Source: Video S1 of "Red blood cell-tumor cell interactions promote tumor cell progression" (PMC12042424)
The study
The authors co-culture human breast and lung cancer cell lines with red blood cells (RBCs) isolated from healthy donors or from patients with localized or metastatic cancer, and test whether this contact affects the tumor cells.

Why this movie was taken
It is one of two time-lapse recordings of H1975 human non-small cell lung cancer cells together with RBCs in ultra-low attachment plates (about 1,000,000 RBCs to 3,000 tumor cells). One recording uses RBCs from a healthy donor, the other RBCs from a patient with metastatic lung cancer; the file does not say which this is. Single panel, greyscale transmitted light, no fluorescent marker. The paper does not label individual objects in this view. 20x objective, 37 °C, 5% CO2. Images were taken every 5 min for more than 18 h (the text says a 22-hour assay); no clock or scale bar is visible in the two frames checked.

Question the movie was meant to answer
How do the shape, attachment and behavior of the tumor cells, and their contacts with RBCs, compare over time between the two RBC sources?

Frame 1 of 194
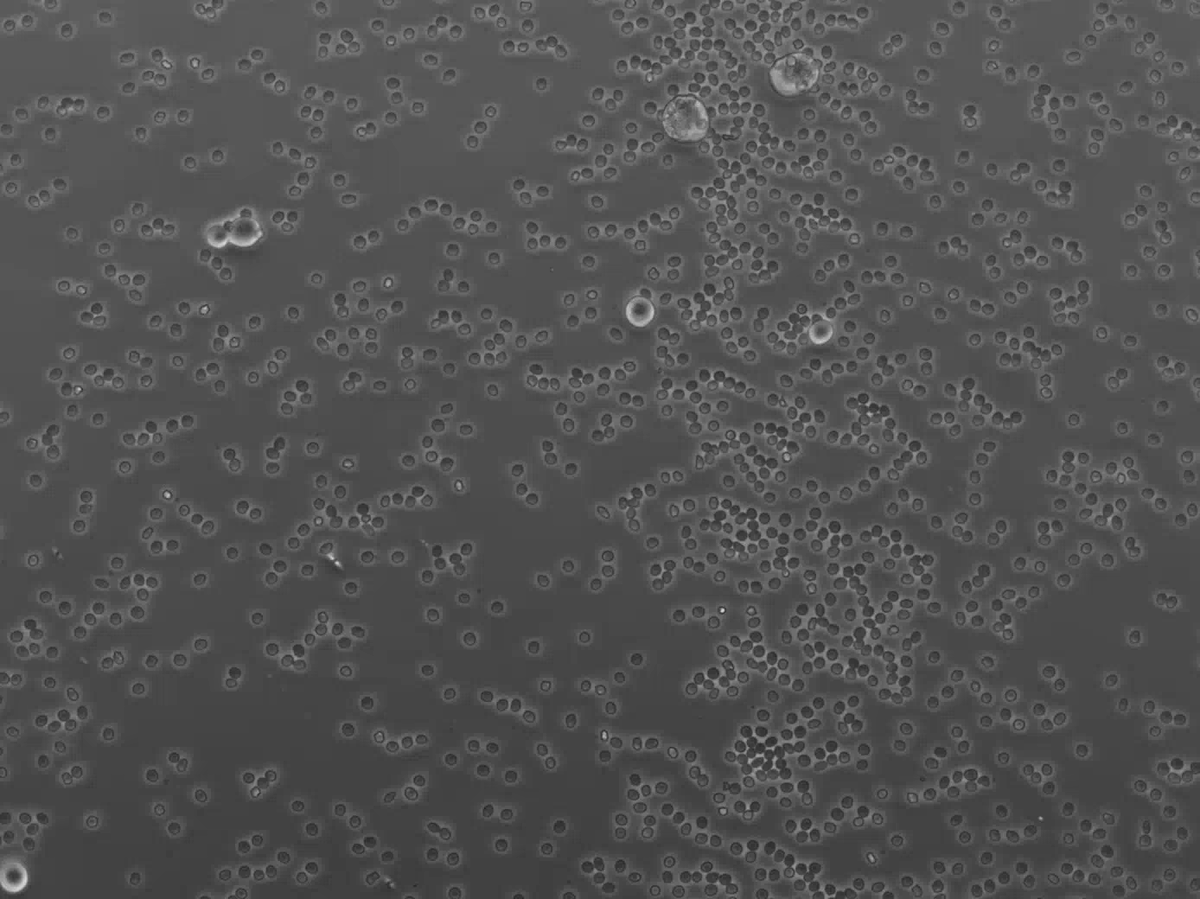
This is a two-cell system in which a few H1975 lung adenocarcinoma cells, probably the seven or so large bodies here, share the well floor with a great excess of red blood cells (RBCs). H1975 cells carry mutant EGFR and normally adhere through integrins, spread and crawl. The ultra-low attachment surface denies them that grip, so they should stay round, clump with one another or, if matrix survival signals are missed badly enough, die by anoikis. The RBCs have no nucleus and cannot crawl, so they move only by settling, drifting or being pushed. The experiment asks whether contact with them, or something they release, changes tumor cell shape, attachment or behavior, and whether the donor's cancer status matters.

At the start the tumor cells are unspread: most are smooth, highly refractile spheres, one with a smaller partner attached. Two near the dense RBC band are much larger and granular with less halo, perhaps swollen, damaged or already flattening; one frame cannot decide. The RBCs have settled as single cells and short side-by-side chains, mostly smooth discs with a few bright or misshapen ones, and no obvious rouleaux. Several touch tumor cells, but at this density that could be chance. The dense band probably reflects uneven settling rather than attraction.

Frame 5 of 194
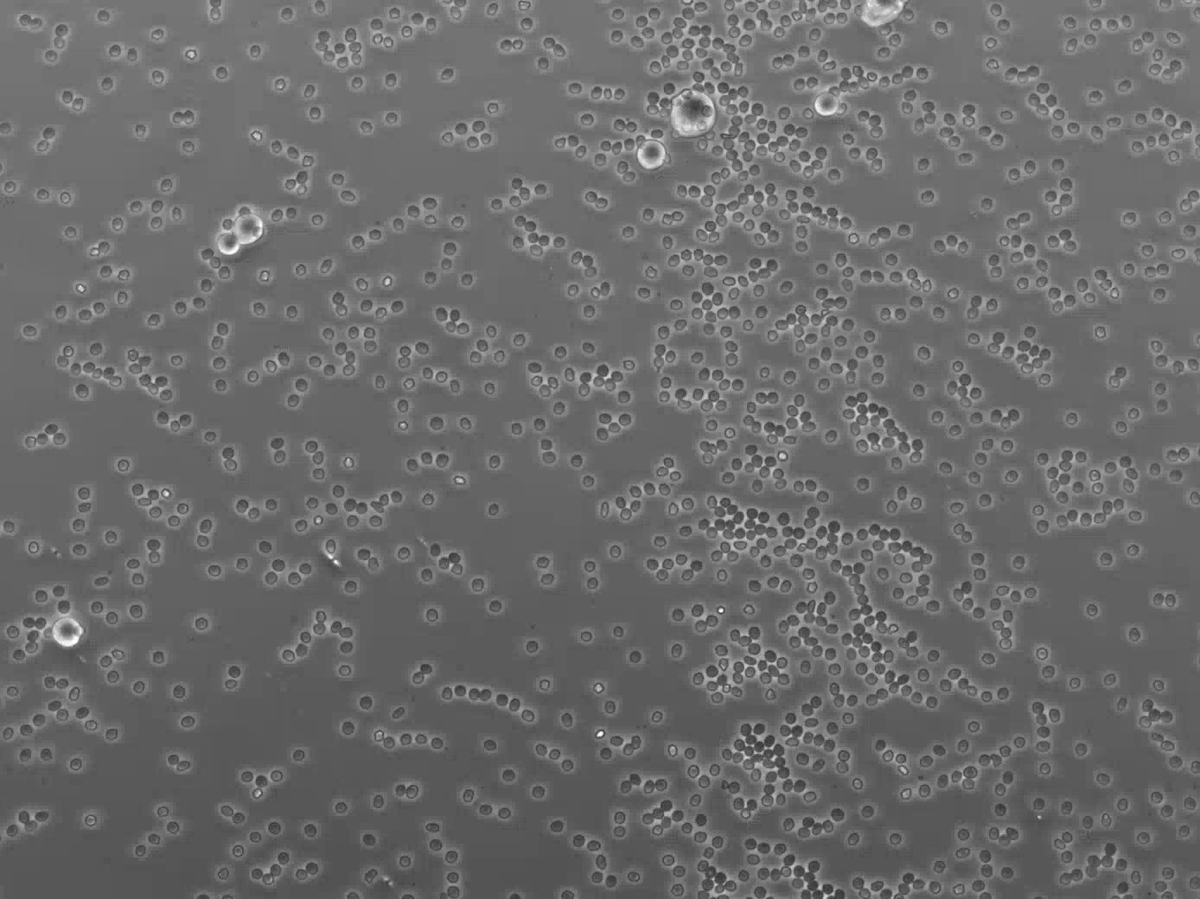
The tumor cells remain unanchored, as expected on a surface that blocks integrin grip. Over about 20 minutes, four of the rounded bodies travel the same way, up the dense RBC band or parallel to it, some by more than ten RBC diameters. They never spread or send out protrusions, so this is probably passive rolling or drift in a slow current rather than crawling. Most RBC clusters shift much less; the bulkier tumor cells probably stand higher in the flow.

Contacts with RBCs are correspondingly brief: one sphere leaves its first RBC neighbor, passes others and ends near a large cell without clearly touching it. The attached pair stays together while turning, suggesting real adhesion between its members.

One large cell was displaced, which argues against my earlier suggestion that it was flattening. The other stays put and looks rounder and darker in the center, though a focus change could explain that. The RBCs remain mostly intact discs, with no visible wave of lysis.

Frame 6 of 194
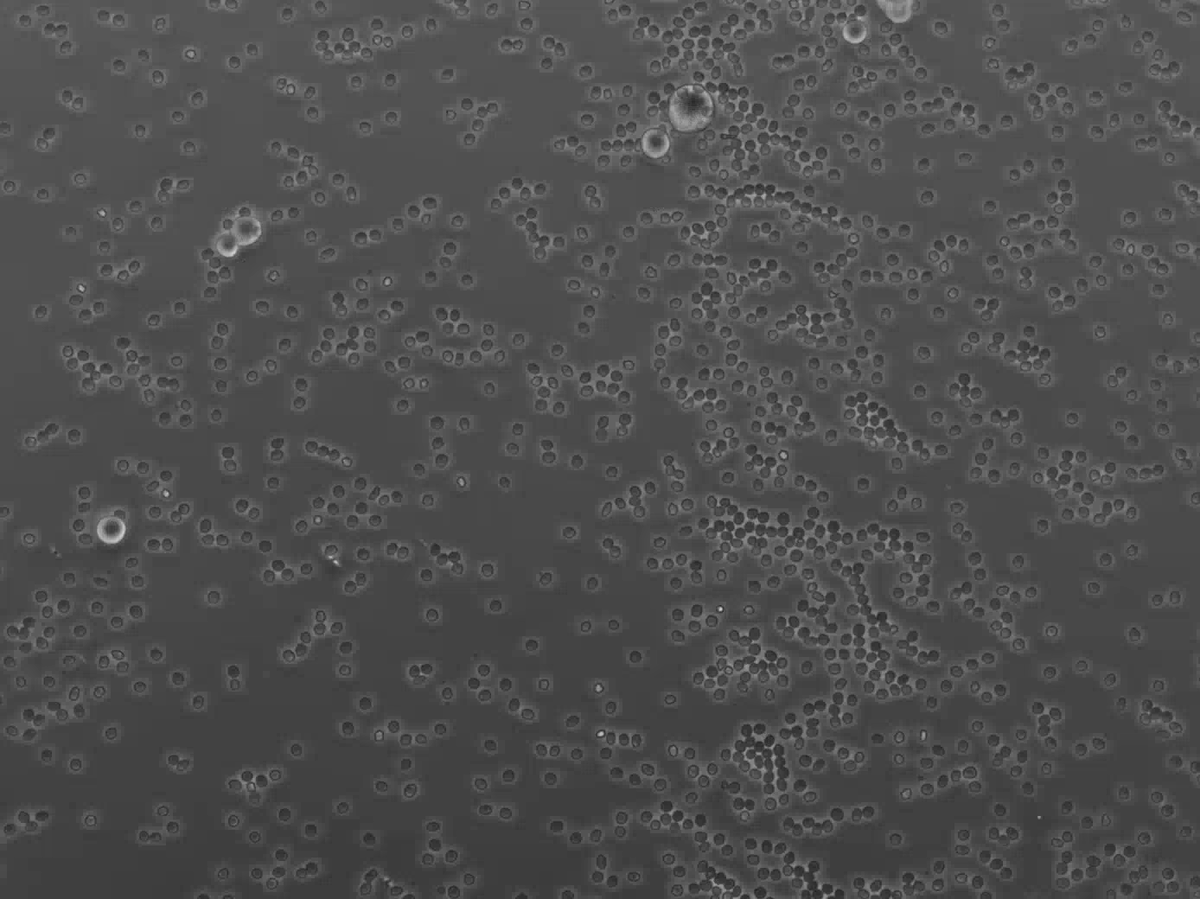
The tumor cells still lack a lasting grip on the well floor, but they are not equally mobile. In one interval, the lone sphere leaves its RBC neighbors and travels about nine RBC diameters, roughly 65 µm assuming normal RBC size, while the sphere near the top moves about six. At more than 10 µm/min with no visible protrusion, this is much faster than carcinoma cells typically crawl, so passive rolling or drift remains likelier.

The attached pair and the largest cell barely move, so bulk alone does not explain mobility, as I suggested earlier. They may be weakly held by the surface or hemmed in by RBCs, or lie in slower fluid.

The lone sphere now overlaps a different RBC, while its former neighbors were not carried along, so that contact was not firmly adhesive. RBC chains also break and regroup, suggesting weak, reversible association. The ring-like look shared by several tumor cells could reflect focus, so I would not read it as damage.

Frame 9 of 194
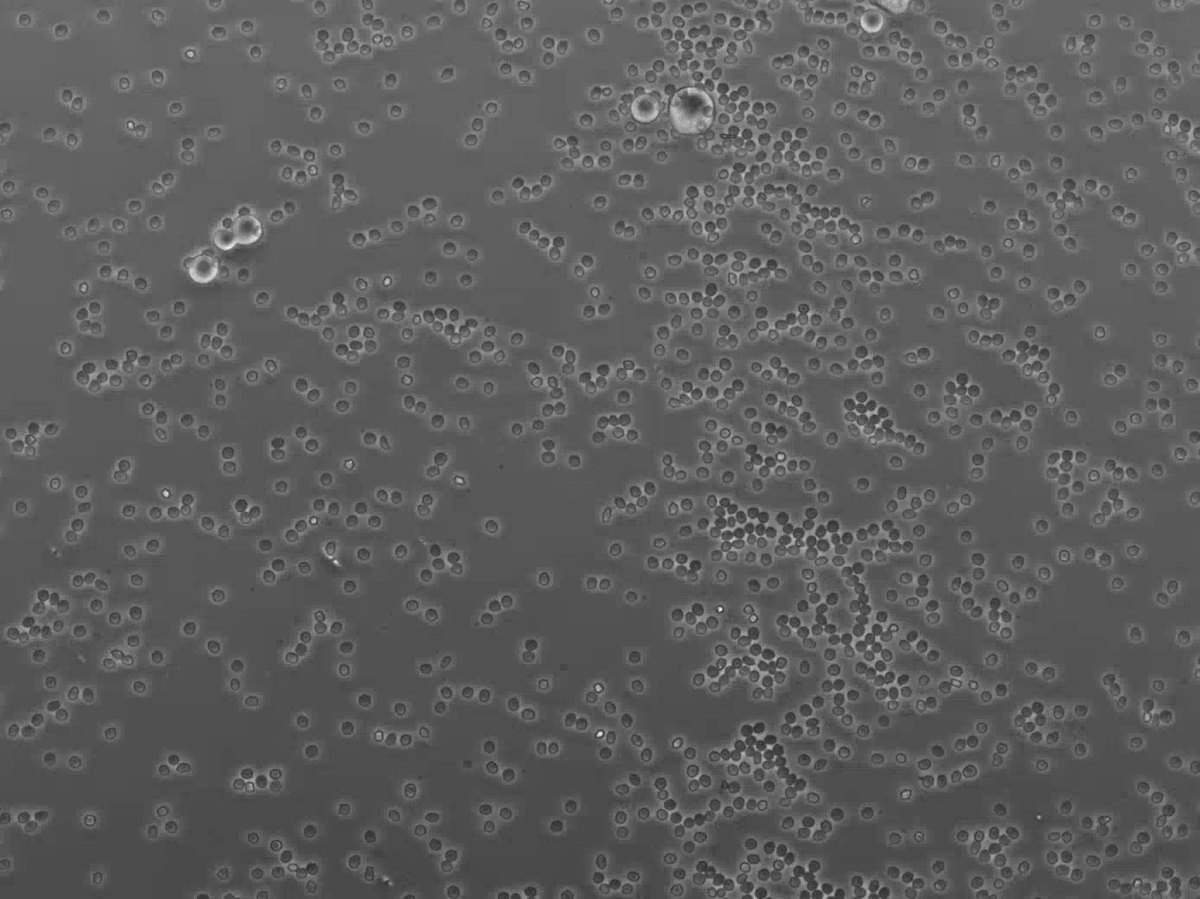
The free tumor cells are being brought together, which is the step that must come before clumping when the floor offers no grip. Over 15 minutes the lone sphere travels about 22 RBC diameters (roughly 165 µm) and stops just short of the attached pair. It stays round without visible protrusions, and its slower middle step coincides with passing through an RBC group, which fits passive rolling or drift against obstacles. RBCs lie along its leading side and partly between it and the pair, probably pushed ahead rather than bound.

Two other spheres each make one move, a few RBC diameters, and then nearly stop beside larger tumor cells. Adhesion, perhaps through cadherins, could hold them, but so could blocking or slower fluid; only continued attachment would tell.

The pair's smaller member pivots without separating. Two RBCs, one on the larger cell and one in the notch, appear to stay while nearby RBCs rearrange, so not all RBC contacts are as brief as I suggested. They may be weakly adherent or simply sheltered.

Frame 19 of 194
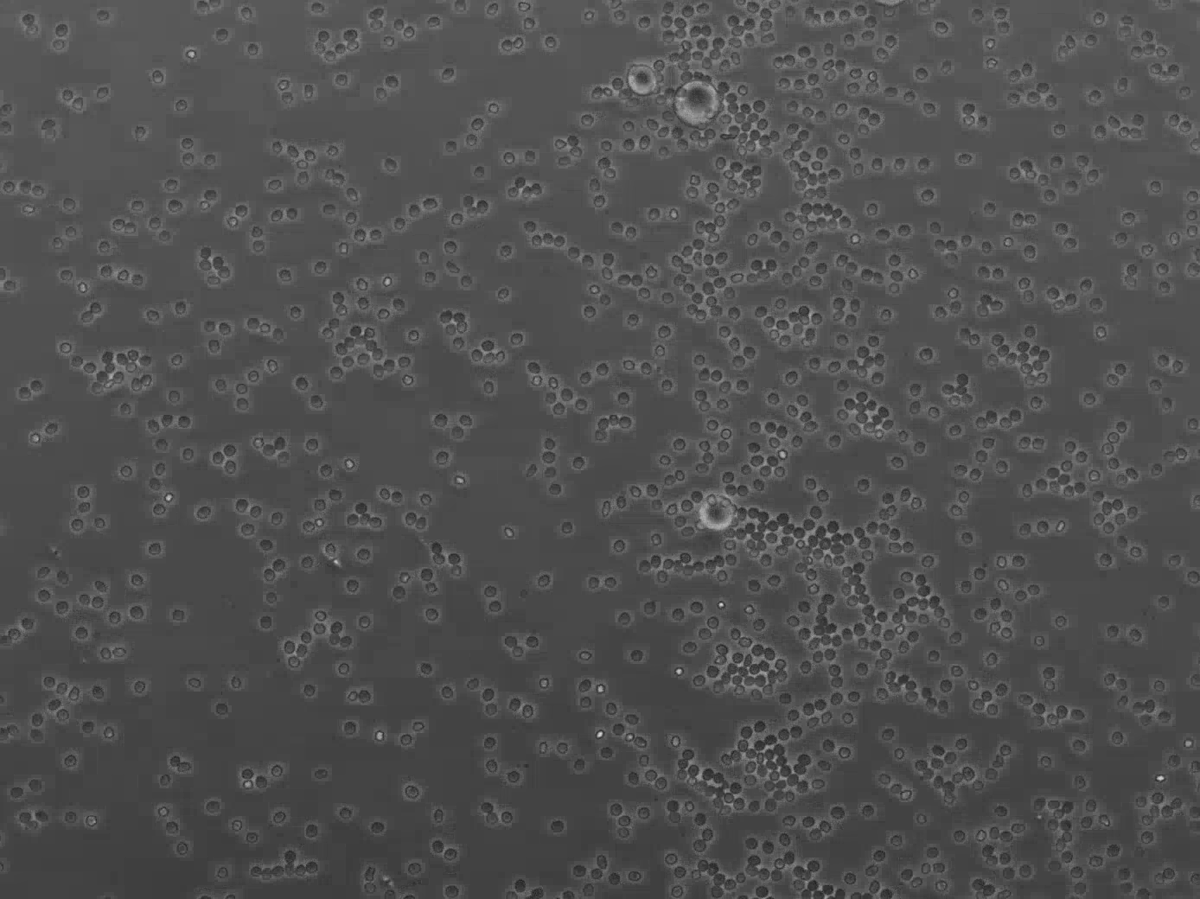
The tumor cells are still being carried rather than anchored, and the gathering I described has not become a clump. The three bodies that had come close separate within about ten minutes: one, probably the lone sphere, leaves along the common drift direction while two remain together. That couple turns as it travels and is gone by the end, so cell-cell adhesion seems selective, though an exchange of partners is possible. The sphere and large cell in the dense RBC band also end farther apart, weakening my suggestion that adhesion had stopped them.

A new, rough-edged tumor cell enters along the same path. It covers about 14 RBC diameters in ten minutes, pauses, moves another eight, and almost stops after lodging at the edge of an RBC patch, where bordering RBCs shift. The packed RBCs probably obstruct it; weak binding is also possible. Its rough outline could be membrane blebs or RBCs against its surface. It has not spread, and most RBCs remain intact.

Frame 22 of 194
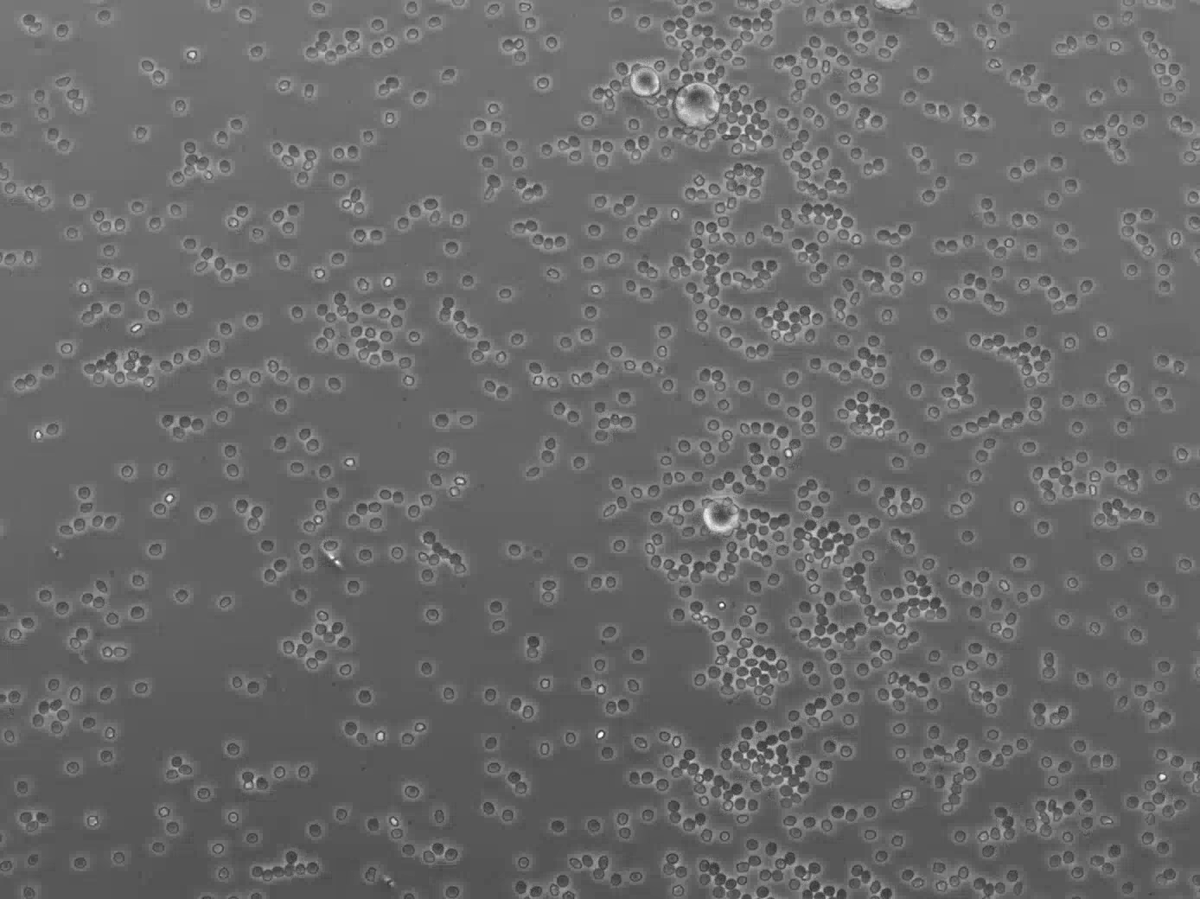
The tumor cells have come to rest: the three fully visible ones hold position for 15 minutes, shifting less than half an RBC diameter. They remain round, with no visible protrusions, so there is no sign that they stopped by spreading. The two near the top stay close but still separated by a narrow gap, so proximity has not led to clumping.

RBCs nevertheless keep rearranging. The row beside the rough-edged tumor cell loosens and the short chain below it breaks up, yet that cell stays put. This weakens my idea that packed RBCs alone were blocking it; a weaker current or weak attachment to the floor is also plausible. Many RBC shifts are around a cell diameter or two, which thermal jostling plus residual drift could produce.

Many of the bright, compact RBCs stay fixed while discs nearby move, so they are probably stuck to the floor, perhaps as altered cells or discs seen tilted. I see no wave of lysis.

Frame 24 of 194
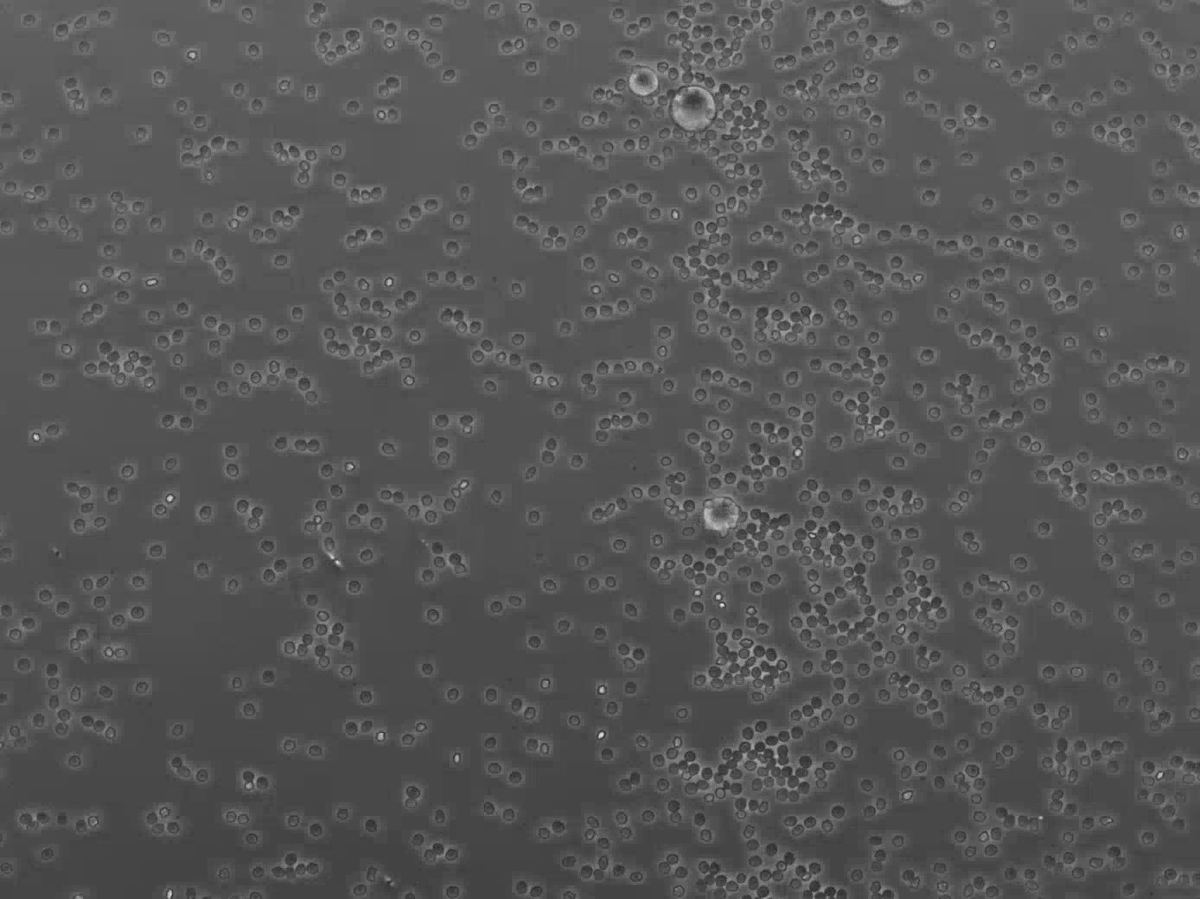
The tumor cells remain parked but still fail to join or spread. Over ten minutes all three fully visible cells shift by less than an RBC diameter, and the two near the top keep their narrow gap, so this looks like rest without adhesion between them.

The rough-edged cell does change: its dark center shrinks and its margin looks more lobed. This may be blebbing, in which actomyosin pressure pushes membrane away from the cortex. Detached cells can bleb without dying, so it would not by itself show anoikis; slow rotation, focus or overlying RBCs could also explain it. Two extra bright specks appear near an existing one just below the cell, but their origin is unclear.

RBC rearrangement is uneven. Sparse chains break and re-form, some into longer rows, whereas packed patches and the ring around an open space near the rough-edged cell largely persist. Crowding and multiple weak contacts probably restrain those cells, without implying attraction to tumor cells.

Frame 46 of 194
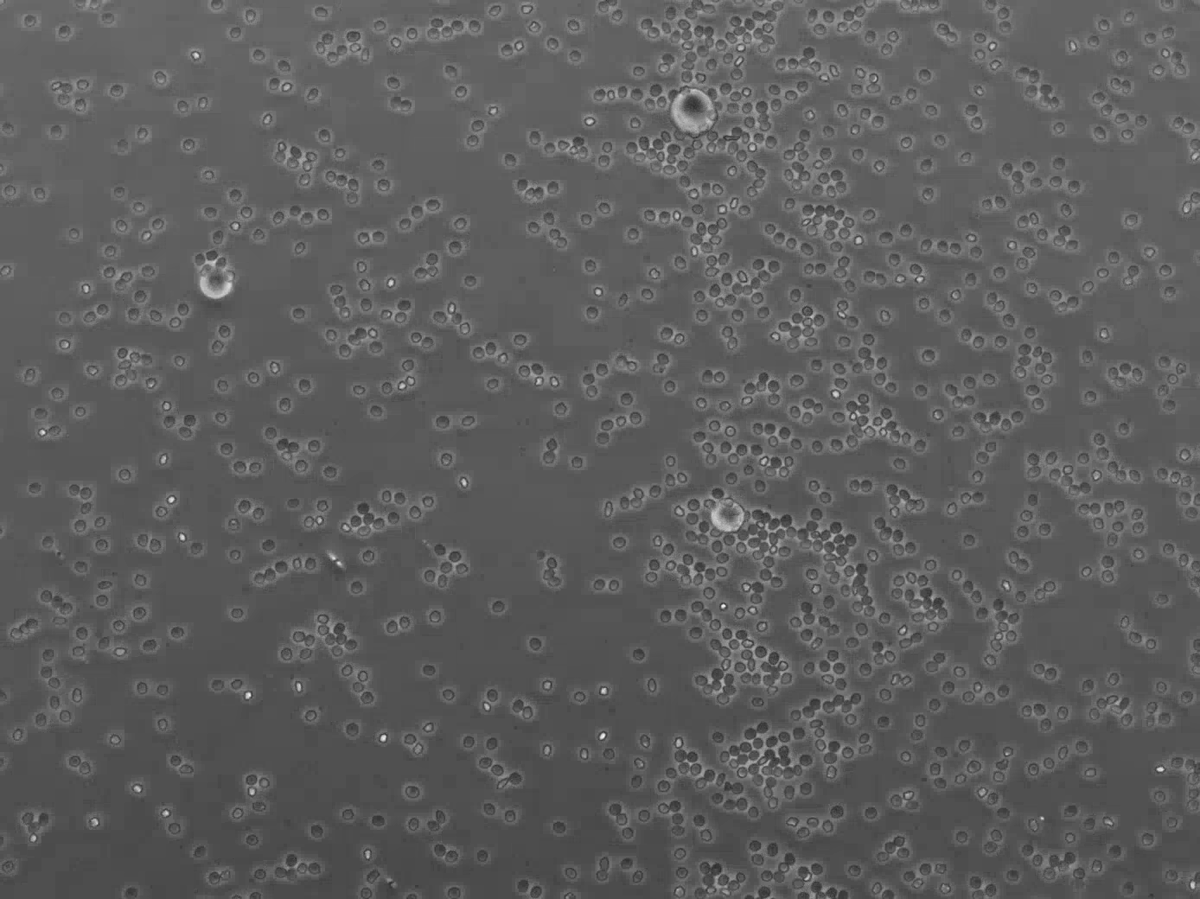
The RBCs start to lock onto the floor, while the tumor cells still fail to build a clump. Over about 110 minutes the share of RBCs that hold position from one image to the next rises from about half to about four fifths, mostly in the last hour and first in the dense band. Slower flow could contribute, but free discs would still jostle thermally, so progressive floor adhesion is likely.

The smaller sphere near the top leaves its large neighbor within ten minutes, moving about three RBC diameters and then reaching the field edge along the earlier drift path. The large cell keeps its size and place, so nothing suggests fusion or engulfment; their closeness was not firm adhesion.

A new sphere enters, covers roughly 20 RBC diameters in 20 minutes, pauses for about 40 minutes against an RBC group, then moves about nine more. It remains round, so stop-and-go rolling past obstacles fits better than crawling. RBCs cap its leading side at both stops, yet several former neighbors stay behind; some may be carried by weak adhesion, others pushed or newly met.

The rough-edged cell is parked but now looks smoother. Blebs may have retracted, or the cell may have turned. Most RBCs remain intact.

